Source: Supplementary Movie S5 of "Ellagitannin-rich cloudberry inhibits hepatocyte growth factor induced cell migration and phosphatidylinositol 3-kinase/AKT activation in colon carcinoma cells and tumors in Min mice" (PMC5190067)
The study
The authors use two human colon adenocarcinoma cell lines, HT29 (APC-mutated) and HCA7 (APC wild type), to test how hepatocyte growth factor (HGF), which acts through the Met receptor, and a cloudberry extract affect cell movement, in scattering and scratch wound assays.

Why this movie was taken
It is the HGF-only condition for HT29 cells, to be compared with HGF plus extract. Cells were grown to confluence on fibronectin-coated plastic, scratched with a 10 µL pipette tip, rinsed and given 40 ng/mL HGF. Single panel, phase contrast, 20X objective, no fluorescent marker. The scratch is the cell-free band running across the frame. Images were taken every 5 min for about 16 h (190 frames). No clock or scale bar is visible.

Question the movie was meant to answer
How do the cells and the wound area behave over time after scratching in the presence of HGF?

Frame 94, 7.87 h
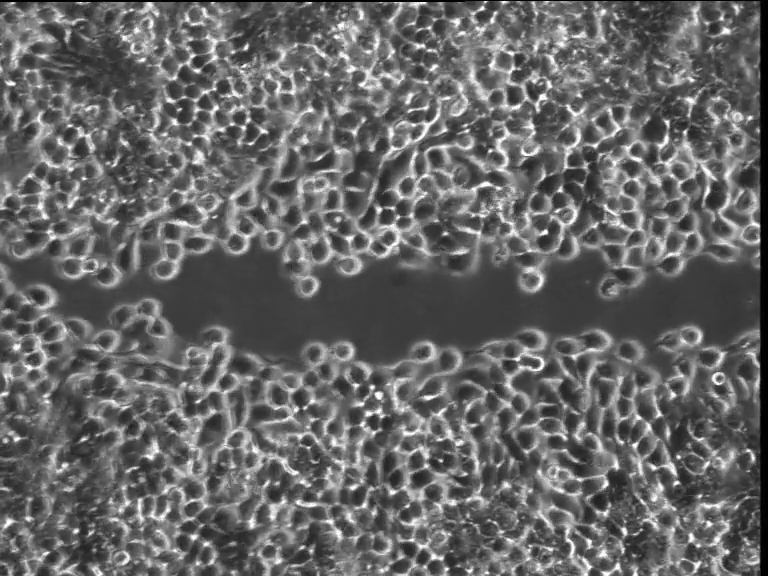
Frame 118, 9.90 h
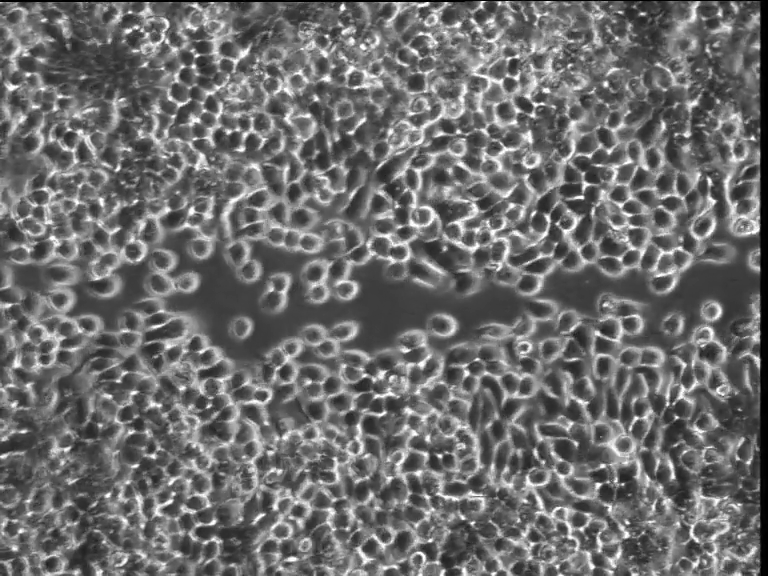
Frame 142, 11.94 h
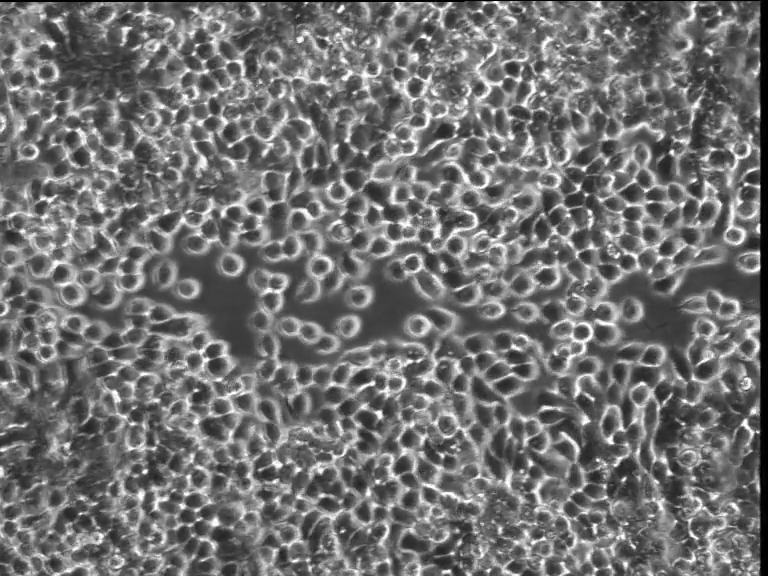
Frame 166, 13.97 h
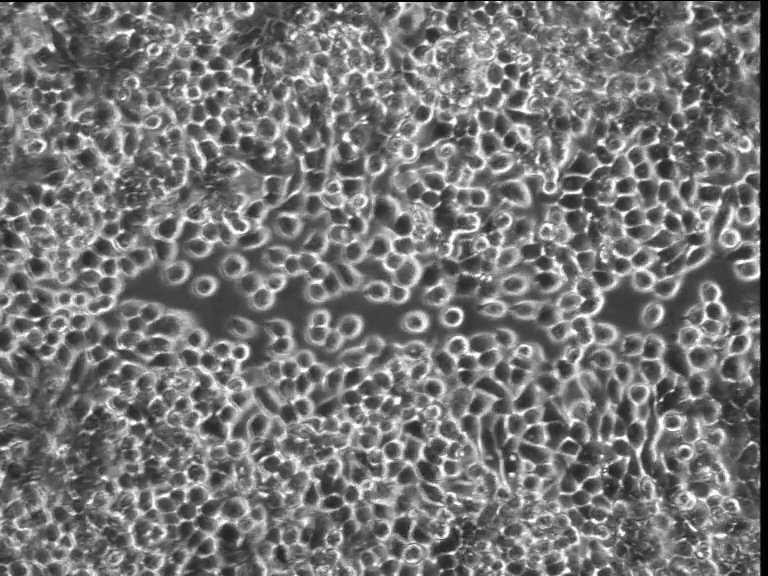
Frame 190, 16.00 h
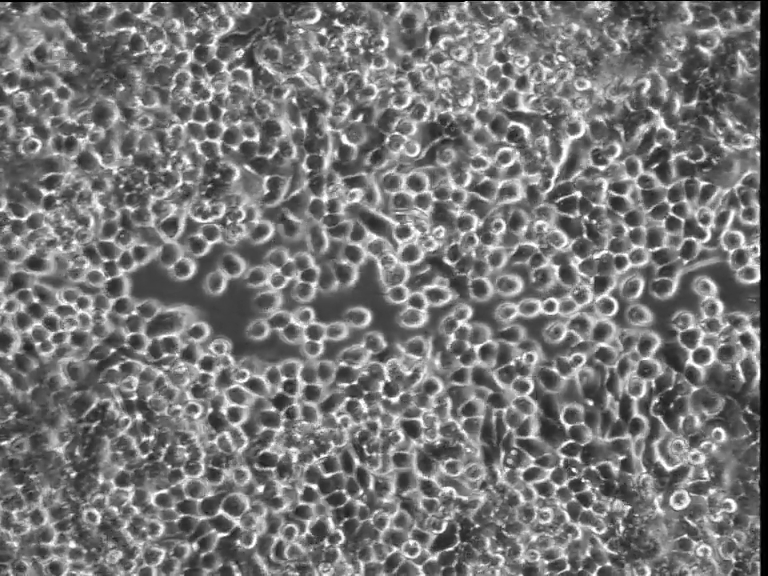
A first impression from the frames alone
Cells loosen from the sheet more as wound closure slows. Bare area falls fastest between about 3.5 and 7.5 h and then closure slows, although most of the gap is still several cell diameters wide. Single cells and clusters start leaving the margins often from about 8.5 h, and the main fronts barely move in the largest pocket between 10 and 12 h. If HGF simply promoted motility, more scattering should help closure. One reading is that the sheet advances through transmitted pull or packing pressure, so breaking cell contacts at the edge uncouples the front from its followers. Relief of crowding, HGF depletion or meeting margins could also slow closure. The timing is seen; the causal link is inference.

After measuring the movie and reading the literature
Wound front slows before most cells detach
In a scratched colon cancer cell layer given HGF, cells break away from the edges late in the film, but in 18 of 20 edge strips of this one wound the front had already slowed by 7-8 h, before most of the detachment, so loosening probably did not start the slowdown.

Limits first. Cause cannot be tested in this one wound: there is no fresh HGF, no adhesion perturbation and no replicate movie. Free cells could not be counted automatically, so whether local detachment comes before local slowing could not be tested strip by strip.

The first reader saw two real things. Bare area falls fastest at 3.5-7 h and then slows, leaving 23.5% at 8.1 h and 4.9% at 16 h. Cells and small groups leave the margins, mostly from about 8.7 h, especially in the pocket left of centre. No frames repeat and the background is nearly steady.

The proposed cause fits the timing poorly. In the front zone, sheet speed peaks near 5.9 h and falls from 13.3 to 8.7 px/h between 5-6 h and 7-8 h, in 18 of 20 margin strips. By 7.2 h one cell is clearly free, with a protruding group and about three rounded cells of uncertain attachment. Two stretches that look cohesive slow over the same hours. The sheet was also loosening, judged roughly by bright halos, while closure was accelerating.

Several measurements go the other way. The pocket does not slow between those two hours; its decline, from 6.7 to 3.1 px/h, comes at 7-9 h, after a first free cell at 5.9 h. Deep cells slow clearly only later (12 of 20 strips at 7-8 h), overlapping detachment. Half speed is reached at 8.6-9.0 h, as detachment becomes frequent. So detachment may well deepen the late stall, most of all in the pocket; it is unlikely to have begun the slowdown along the wound as a whole.

Other movies give weak support. All three other wounds slow without widespread scattering, and the less loosened HT29+extract wound stays 44% open. They are single movies, and the extract inhibits Met.

The better account is a rise and fall in drive, relief of crowding, or both. The paper's blots show AKT activation in HT29 peaking at 0.5-1 h and weak by 4-8 h, and inhibitors of PI3K or MEK slow closure. That link is inference from sparse cells, and density was not measured. Meeting margins explain only part of the fall.

The paper plots the slow-fast-slow curve as a mean of three experiments and describes HT29 dissociation in islands, but in the passages read does not join the two. The nearest opened paper maps speed by distance in HGF-treated wounds of another line. What is left as new is only the order of events in one wound. Labelled nuclei and fresh HGF at 6 h would decide it.

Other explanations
1. Detachment starts the slowdown (first reader): about 12%. For: points (a) to (d) above; the pocket at 8-9 h is down 54% from its 6-7 h value while the cohesive bottom stretch is down 37% from its peak. Against: 18 of 20 front strips slow before most visible detachment; two cohesive-looking stretches slow too; the halo index rises while closure accelerates; the less loosened HT29+extract wound ends 44% open against 5%, confounded by Met inhibition, one movie each.
2. Detachment does not start the slowdown but deepens it after about 8-10 h: about 25%. For: scattered cells sit in the pocket with little net advance, deep zone slows late. Not excluded.
3. Opposing margins meeting, as main cause: about 8%. It cuts total area rate at the left end, but other stretches slow from 5-7 h with 65-130 px open.
4. Relief of crowding: part of the best explanation. For: front slows before deep zone. Density was not measured.
5. Local scratch damage or substrate holding back the pocket: plausible there only, untested.

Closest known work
Nearest opened: PMC3435317 (passages). Same: HGF, scratch wound, velocity maps by distance from edge, front faster at first, deep cells recruited layer by layer. Differs: DA3 cells; front halts after closure and distant cells stay faster late; here the front slows with the gap open.
PMC5379206 (opened, passages): HGF in MDCK islands raises speed, lowers neighbour coordination, makes E-cadherin less intact. Same: weaker coupling under HGF. Differs: goes with more expansion; no wound.
PMC5990758 (abstract only): velocity depends on density in migrating monolayers. PMC6110746 (abstract only): follower mechanics select leaders at a wound margin.
Left as new: only the order of events in one HT29 wound, front slowing before most visible detachment. Six searches made; none of the returned abstracts states this.

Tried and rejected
Three automatic detectors of isolated cells missed visible free cells or marked sheet texture, so detachment timing rests on looking. A 'followers slow first' reading from fixed-row velocities was dropped: relative to the moving margin the front slows first. Early speed against leftover width: no relation (rho -0.19). Initial width against leftover width: no relation (rho 0.05, p = 0.88). Bare area in s006 and s008 is approximate because the mask picks up flat sheet late. My first version said only one free cell was present at 7-8 h; this was too strong and is corrected.

